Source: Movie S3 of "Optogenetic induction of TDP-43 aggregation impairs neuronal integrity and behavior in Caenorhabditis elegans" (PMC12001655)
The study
The authors express human TDP-43, a protein linked to ALS and frontotemporal lobar degeneration, fused to mCherry and the light-responsive Cry2olig domain in all neurons of C. elegans. Blue light is used to control clustering of the fusion protein, and neurons and behaviour are examined in worms kept in the dark or under blue light.

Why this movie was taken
It belongs to the mechanosensory (gentle touch) test. This file shows wild-type (N2) worms, without the transgene, cultured in the dark; companion movies show wild-type worms given 72 h of blue light from the L4 stage and the transgenic strain in both conditions. Single panel, transmitted light, no fluorescent marker. A thin filament on a dark holder enters from the lower right; the main text does not describe this tool, but it is presumably what touches the worm. Exact worm age, time scale and spatial scale are not stated in the main text, and no clock or scale bar is visible in the frames seen.

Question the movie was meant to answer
How, if at all, does a dark-cultured wild-type worm's movement change when it is gently touched?

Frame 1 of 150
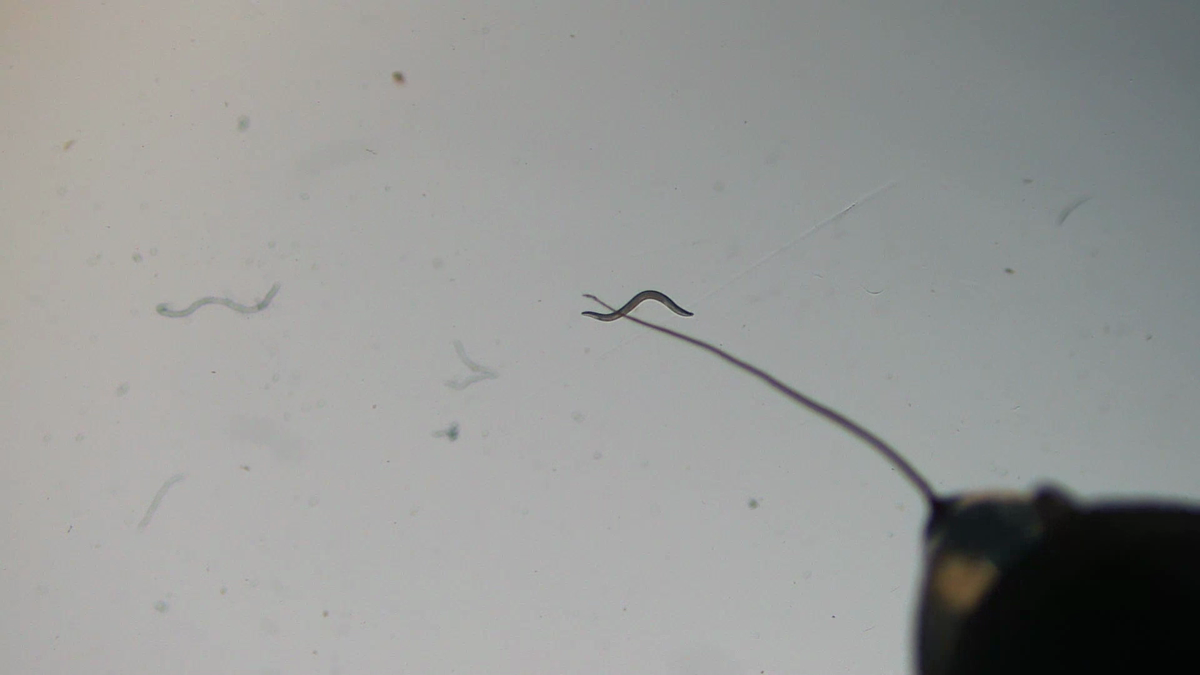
A wild-type worm lies on the plate surface with its body in an S-shaped wave, the posture produced when dorsal and ventral body-wall muscles contract in alternation under motor neuron control. Passing that wave along the body drives crawling: waves running from head to tail push the worm forward, and the reverse backs it up.

From other work, six touch receptor neurons lie just under the cuticle, and their MEC-4/MEC-10 channels open when the skin is indented. ALM and AVM serve the front half and favour the AVD and AVA command interneurons, so the worm backs away; PLM serves the rear half and favours PVC and AVB, so it speeds up forward. Gentle touch therefore tests the path from sensing to motor choice, and this worm, lacking the TDP-43 transgene and kept in the dark, gives the intact baseline.

The filament already crosses the body near one end, but a flat view cannot show whether it presses on the cuticle or only hovers above it. The smooth, evenly bent posture fits a worm with working motor control, although one frame cannot show whether it is crawling or paused. Both ends taper, so head and tail, and hence which neurons would be touched, remain undecided.

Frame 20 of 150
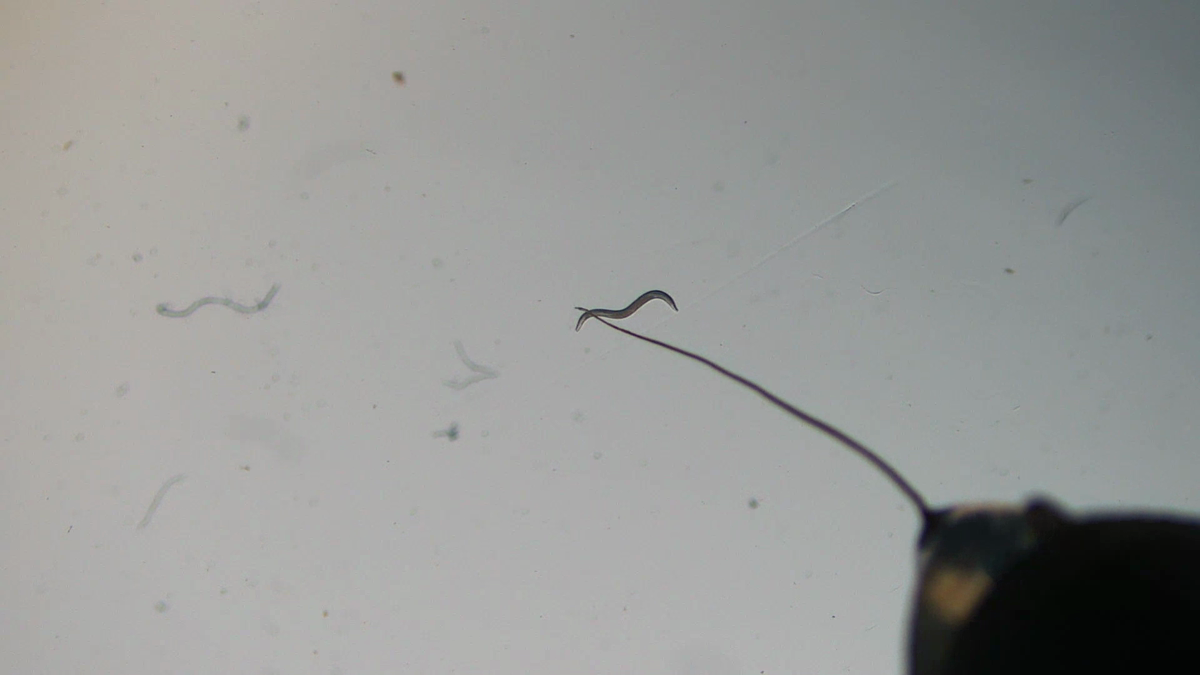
The worm is crawling slowly, with the end nearest the filament leading. That end bends into a new curve to one side, the older bends sit progressively farther toward the opposite end, and the trailing tip draws in after them. A wave running from the leading end to the trailing end is what motor neurons produce when they pass bending from segment to segment, probably helped by stretch feedback. The bends also slip backward a little over the plate, so only part of the wave becomes progress.

If this is forward crawling, driven by AVB and B-type motor neurons, the leading end is the head; if the worm is already backing through AVA and A-type neurons, it is the tail. The taper does not settle this.

The filament now crosses closer to the leading tip, partly because the tool itself has shifted. The worm shows no reversal or clear burst of speed, so either contact has not been firm enough to trigger a switch, or the worm was already responding when the movie began.

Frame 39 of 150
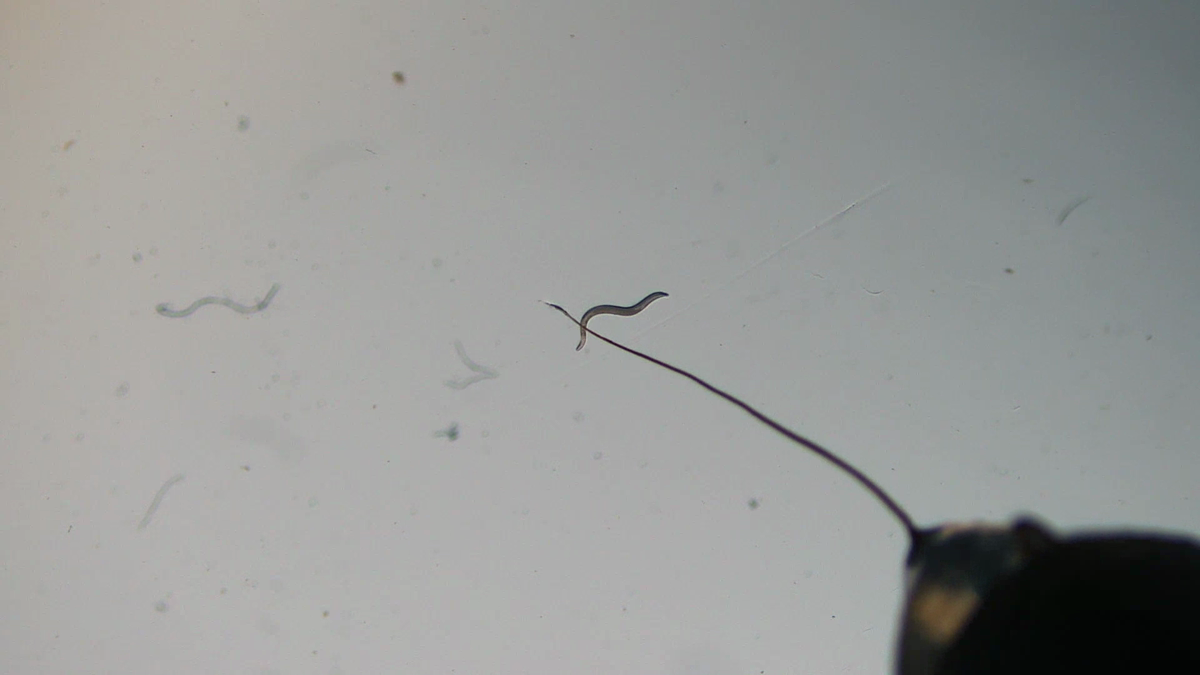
The worm keeps crawling in the same direction, and its motor circuit has still not switched. The leading end pushes on past the filament and the bend behind it becomes a sharper hook, while the trailing tip draws up and over the last crest, so its own hook nearly straightens. Each segment takes up roughly the curve of the one ahead, though the bends again slip backward a little on the agar.

The leading end is slightly rounder than the trailing end, which narrows to a finer point. In C. elegans the hermaphrodite tail is the more drawn-out end, so the leading end is probably the head, which favours forward crawling through AVB and B-type motor neurons.

The filament now comes into sharper focus, and by about frame 36 its tip is scoring the agar just beyond the worm. The tool is therefore lowered onto the plate with the body beneath it, about a fifth of a body length behind the leading tip. Contact with the ALM/AVM territory becomes likely during this interval. No reversal has followed yet, so either the touch has only just become firm enough or the circuit has not yet responded.

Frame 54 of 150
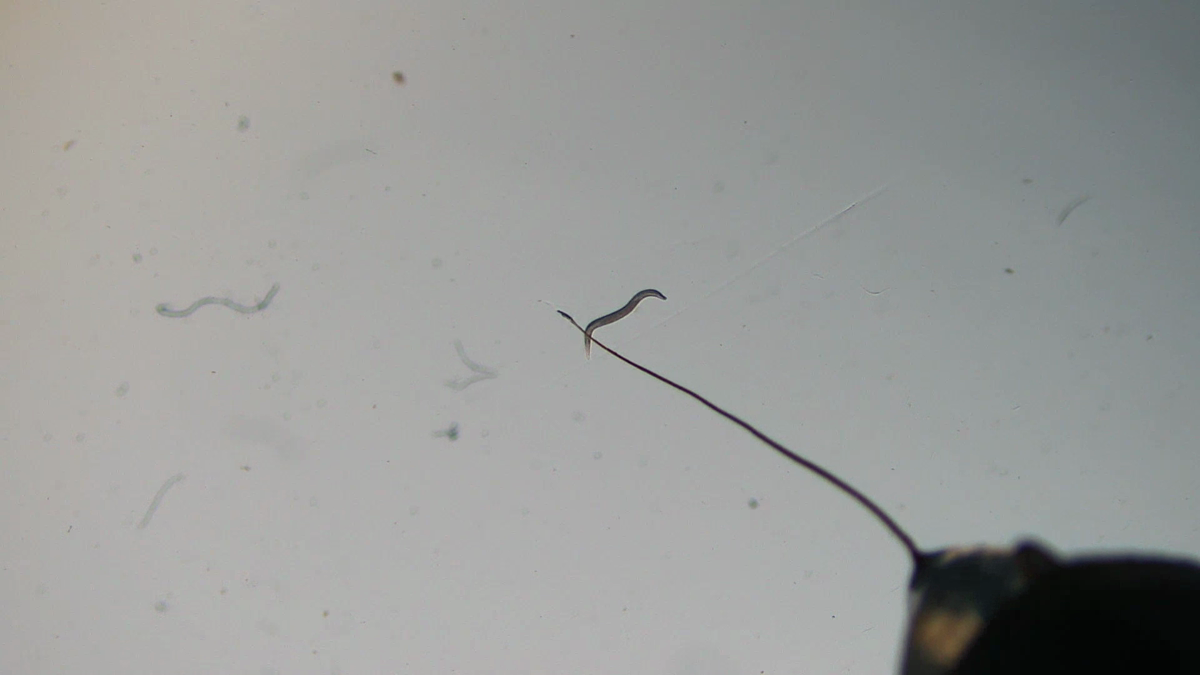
The worm stops advancing and then reverses its bending wave, so its motor circuit has switched. The bends slide toward the far end until about frame 42, hold their place for a few frames, and from about frame 46 travel back toward the filament. By frame 54 they have shifted by more than a tenth of a body length, and the far end has curled over into a new hook. The body itself has slid only slightly the other way, so the motor pattern changes direction before the worm gains much ground.

The filament's tip goes on scraping the agar beyond the worm as the tool is drawn back, so the filament is pressed down across the body. The body kinks where they cross, although dragging could account for some of that bend. Contact is therefore very likely, about a fifth of a body length from the near tip, but its force cannot be seen, and a spontaneous reversal at the same moment is not excluded.

The near end looks rounded when it lies flat and the far end finer, so the near end is still probably the head. If so, the touch falls in the ALM/AVM territory, which would favour AVD and AVA over the forward circuit and make the worm back away from the touch.

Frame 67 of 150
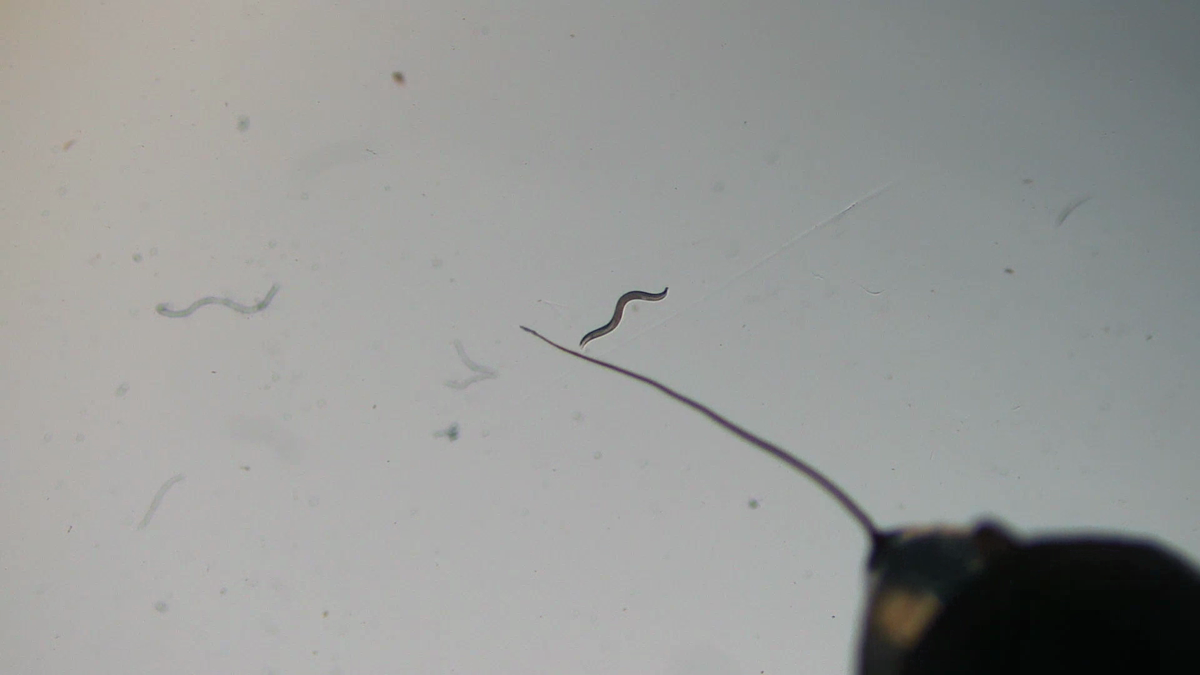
The worm is now backing away in earnest, with bending waves that start at the end away from the filament and travel toward the touched end. The far tip swings from one side to the other, the crest behind it moves toward the middle of the body, and the near tip draws in. The wave travels at nearly 2% of body length per frame, against about 1% during the earlier crawl, yet the far tip gains little ground, so much of this first wave slips on the agar.

The filament slides along the near end, catches there, then springs free between frames 62 and 63, its tip jumping about a quarter of a body length in one frame. A tool that had only hovered would not load and release like this, so it had been held by the worm, the agar or both.

Reversal followed the likely contact, as expected if touch receptor neurons shifted the balance of command interneurons, although a spontaneous reversal remains possible. Worms mostly crawl forward when undisturbed, and the near end, which led before, is the rounder of the two while the far tip is sharply tapered. The near end is therefore probably the head, and this is backing through ALM/AVM, then AVD/AVA and A-type motor neurons.

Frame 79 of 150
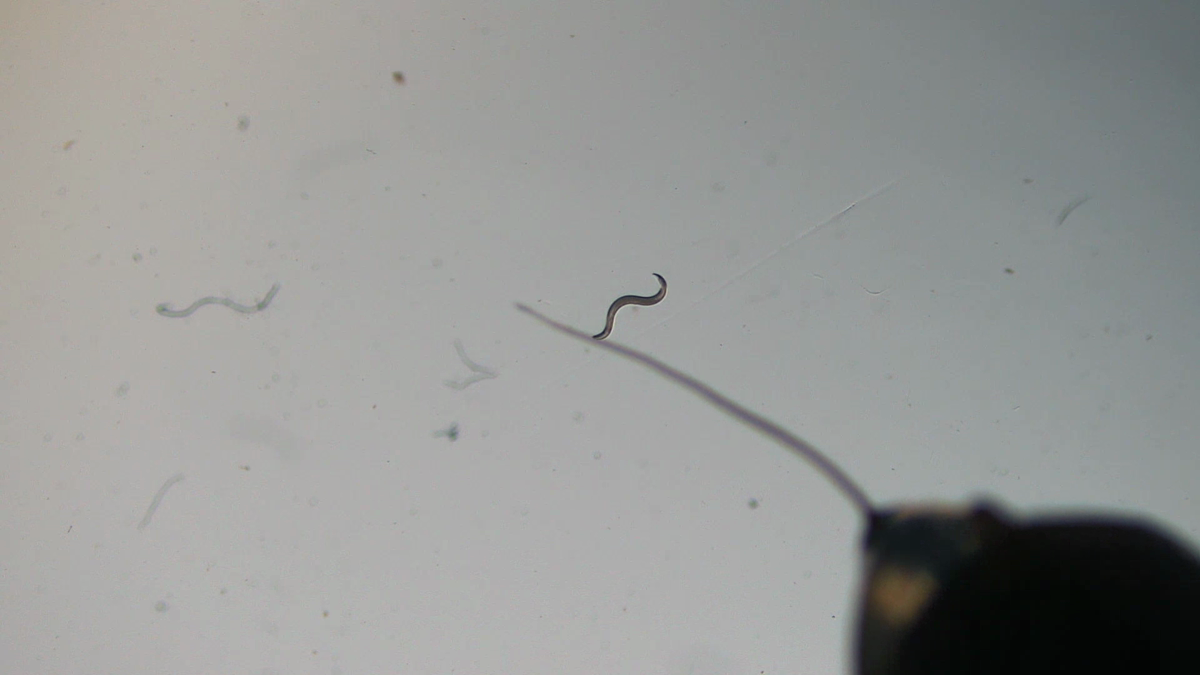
The worm keeps moving away from the filament, so the switch has become sustained locomotion. The far end bends steadily into a deep hook, the crest behind it shifts a little toward the middle of the body, and the near tip follows, gaining ground in the same direction. This is a new bend being added at the leading end while older ones pass back along the body. There is still some slip, but more of the wave now becomes progress than in the last interval.

The filament has gone out of focus while the worm stays sharp, so the tool has probably been lifted; its apparent meeting with the near tip need not be contact. If so, the movement outlasts the touch. In other work, AVA and its partners can stay active for seconds after a brief stimulus, which would sustain backing. The leading tip looks fine, which suits a tail, but a head bending deeply during PVC/AVB-driven forward escape is not excluded.

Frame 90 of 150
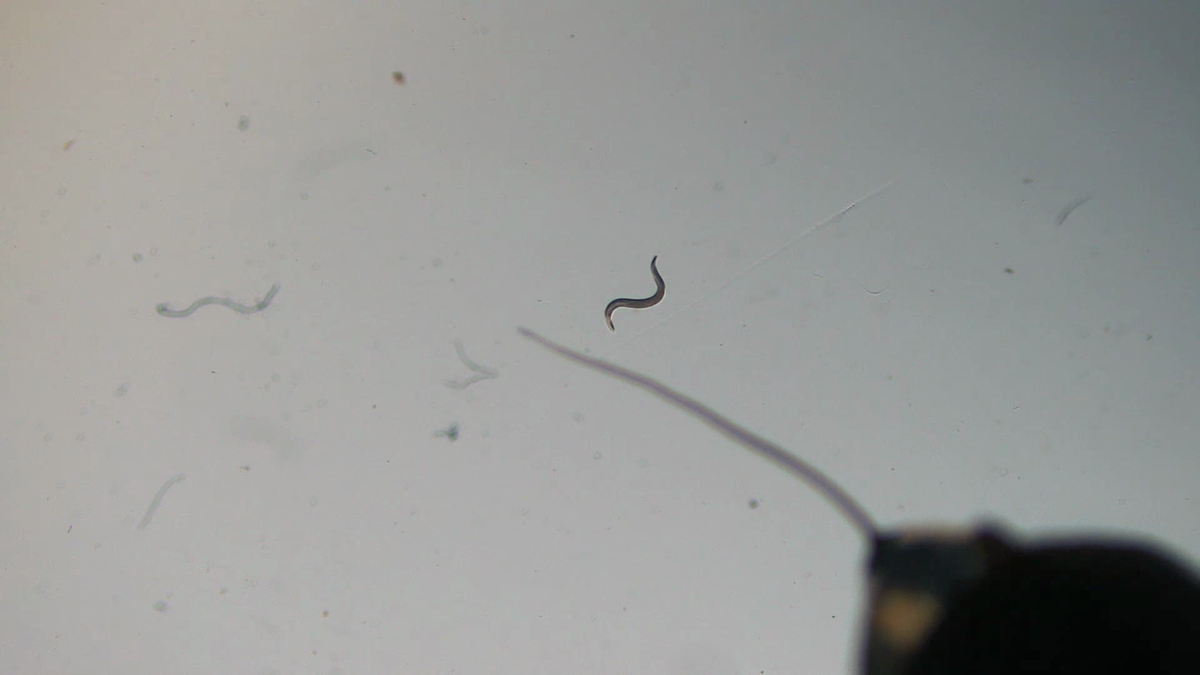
The worm completes another bend away from the filament and keeps moving throughout the interval, so the escape movement shows no sign of ending. The far tip unfolds from its deep hook and reaches ahead at a nearly steady rate, while the near tip draws in and curls into a hook of its own. Bends still run toward the near end at nearly 2% of body length per frame, about as fast as just after the switch, so the circuit has not yet relaxed from its fast backing rhythm.

By the end a clear gap separates the worm from the filament, and the tool itself is retreating. With no touch input left, the backing command is probably being sustained inside the circuit: in other work, activating AVA is enough to start and maintain backing, and the A-type motor neurons it drives can generate the rhythm themselves [PMC5780044].

The far tip is the finer of the two, which again favours head near the filament and tail leading, hence backing, though internal anatomy is not clear enough to prove it.

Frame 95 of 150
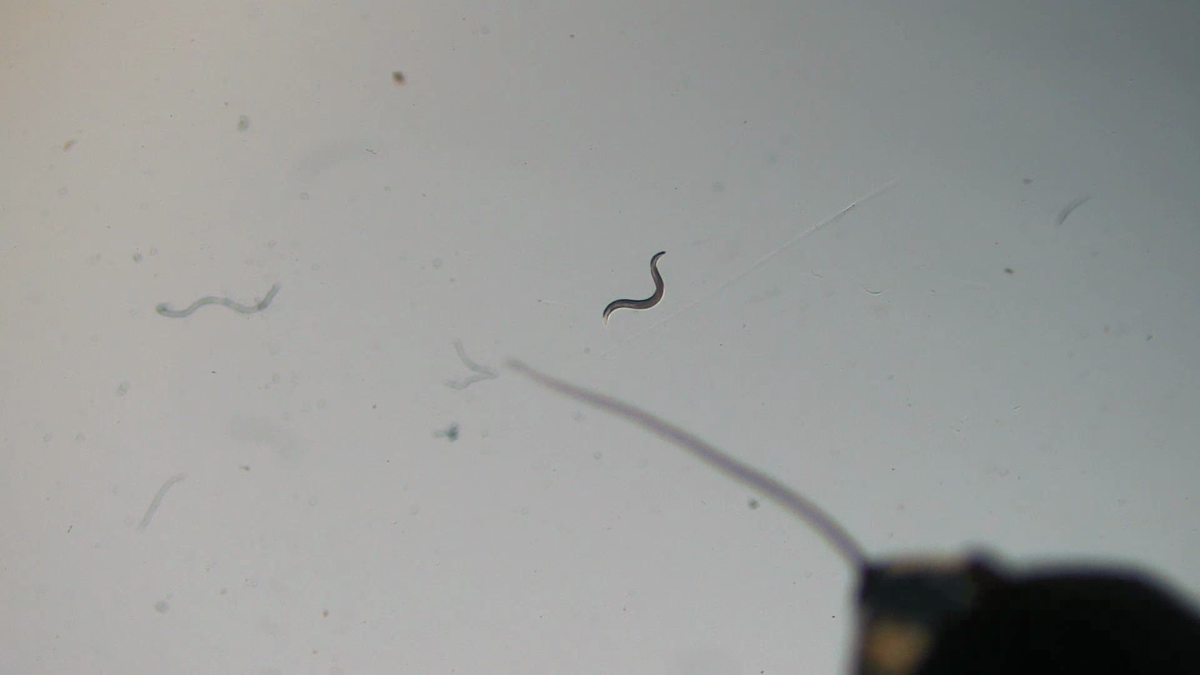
The worm goes on moving away from the filament without a break, and its bends still travel at about the rate of the last interval. The far tip bends gradually toward the opposite side from its deep hook and reaches slightly ahead, while the main crest stays nearly fixed on the plate. The near tip draws in, and its hook opens as it follows the body ahead. Dorsal and ventral muscles at the leading end are therefore still alternating, and the bend still passes toward the near end, with little slip.

The filament withdraws farther, so no touch sustains this motion. Persistent activity in the chosen command circuit could explain it, with no visible decline yet.

The far tip looks darker here, but brightness at either end changes with how the body bends and lies, so it says little about anatomy. The wave still starts at the end that has looked finer, which fits a tail leading in AVA-driven backing.

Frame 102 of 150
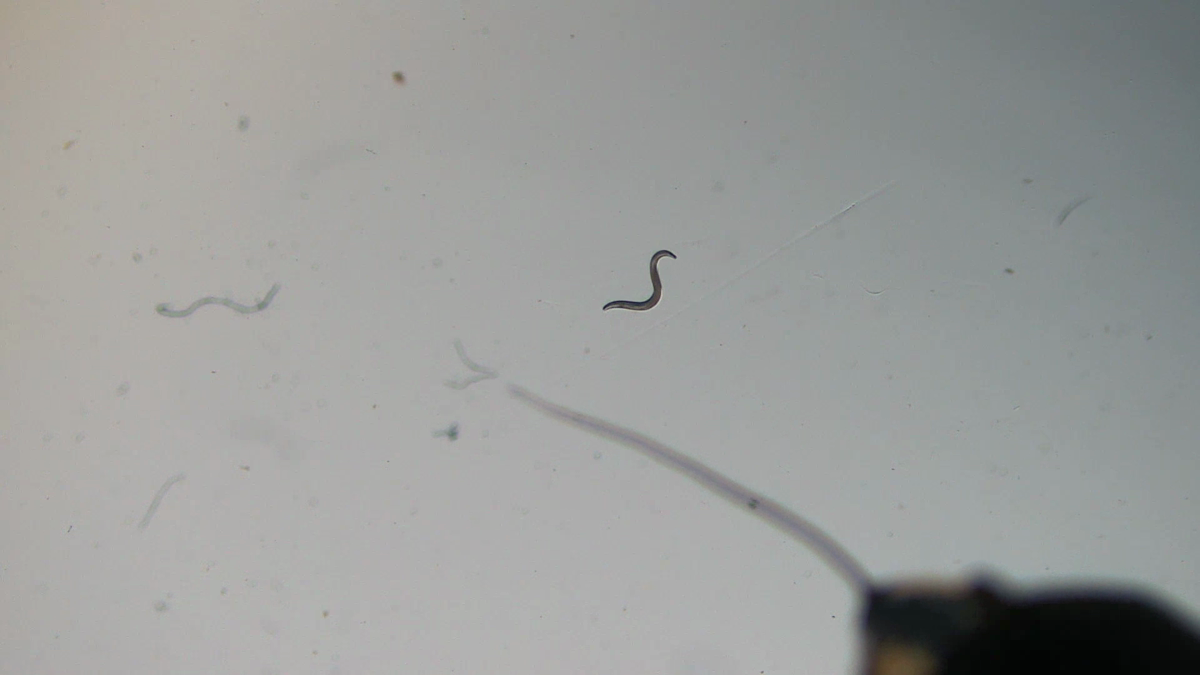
The worm keeps its wave running in the same direction, away from the filament, but the wave slows to roughly 1.2% of body length per frame, from nearly 2% soon after the switch. The far tip bends steadily over into a fresh hook, so muscles on one side of that end are shortening while the opposite side relaxes. Meanwhile the near tip loses most of its own hook, straightening as the bend ahead of it comes back along the body. The main crest stays close to its place on the plate, so the body gains a little ground with only modest slip.

The filament has moved farther off and then nearly stopped, leaving a clear gap, so bending continues without contact. That supports circuit activity outlasting the touch, now probably falling as the rhythm slows. The worm has neither turned sharply nor resumed its original direction. Both tips look narrow and dark, but the far tip stays slightly finer, in keeping with continued backing.

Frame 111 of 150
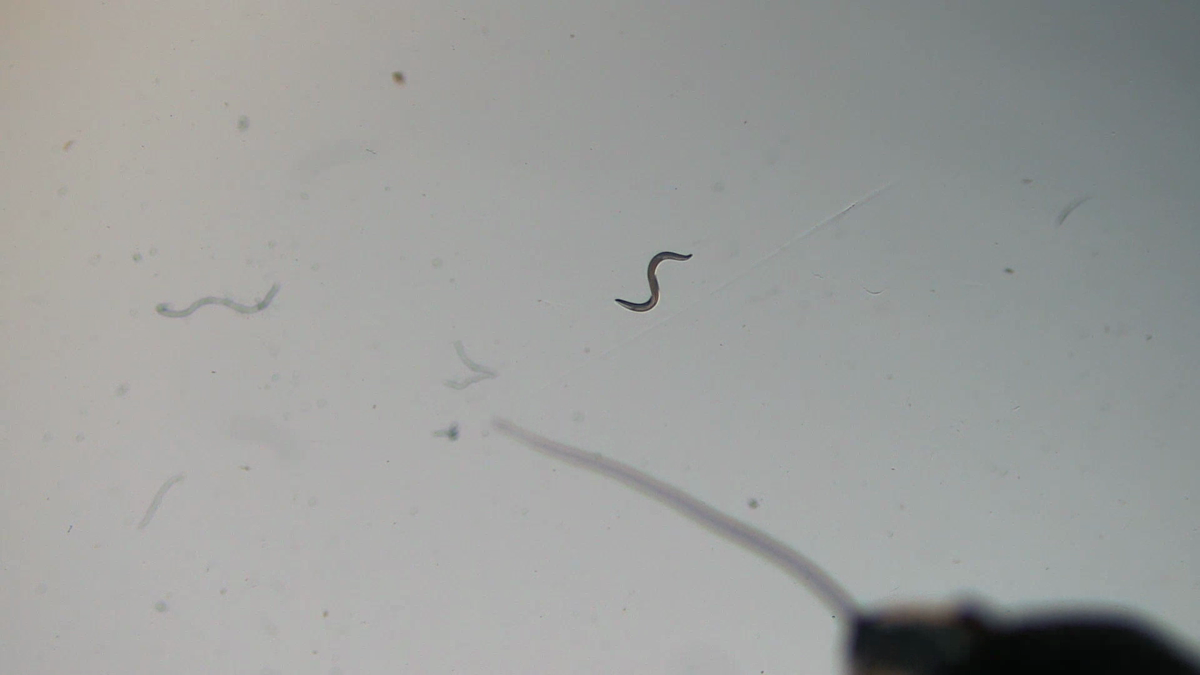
The worm keeps moving slowly away from the filament and gains more ground than in the last interval, so the state set around the time of probable touch is still running. The far tip opens its fresh hook and reaches ahead while the near tip draws in behind it and begins to curl. The lower bend slips only slightly toward the near end and the middle of the body barely shifts, so the worm mostly threads along its own curve. That requires alternating muscle contraction along the whole body, with the wave still starting at the far end.

The filament withdraws further without meeting the worm, so contact cannot be renewing the drive. Lasting activity in the selected command circuit is one explanation; the other is that the worm has settled into ordinary slow crawling. No deep turn appears, although in other work longer touch-evoked reversals often end in one. The far tip again looks the finer, weakly favouring a leading tail and hence backing.

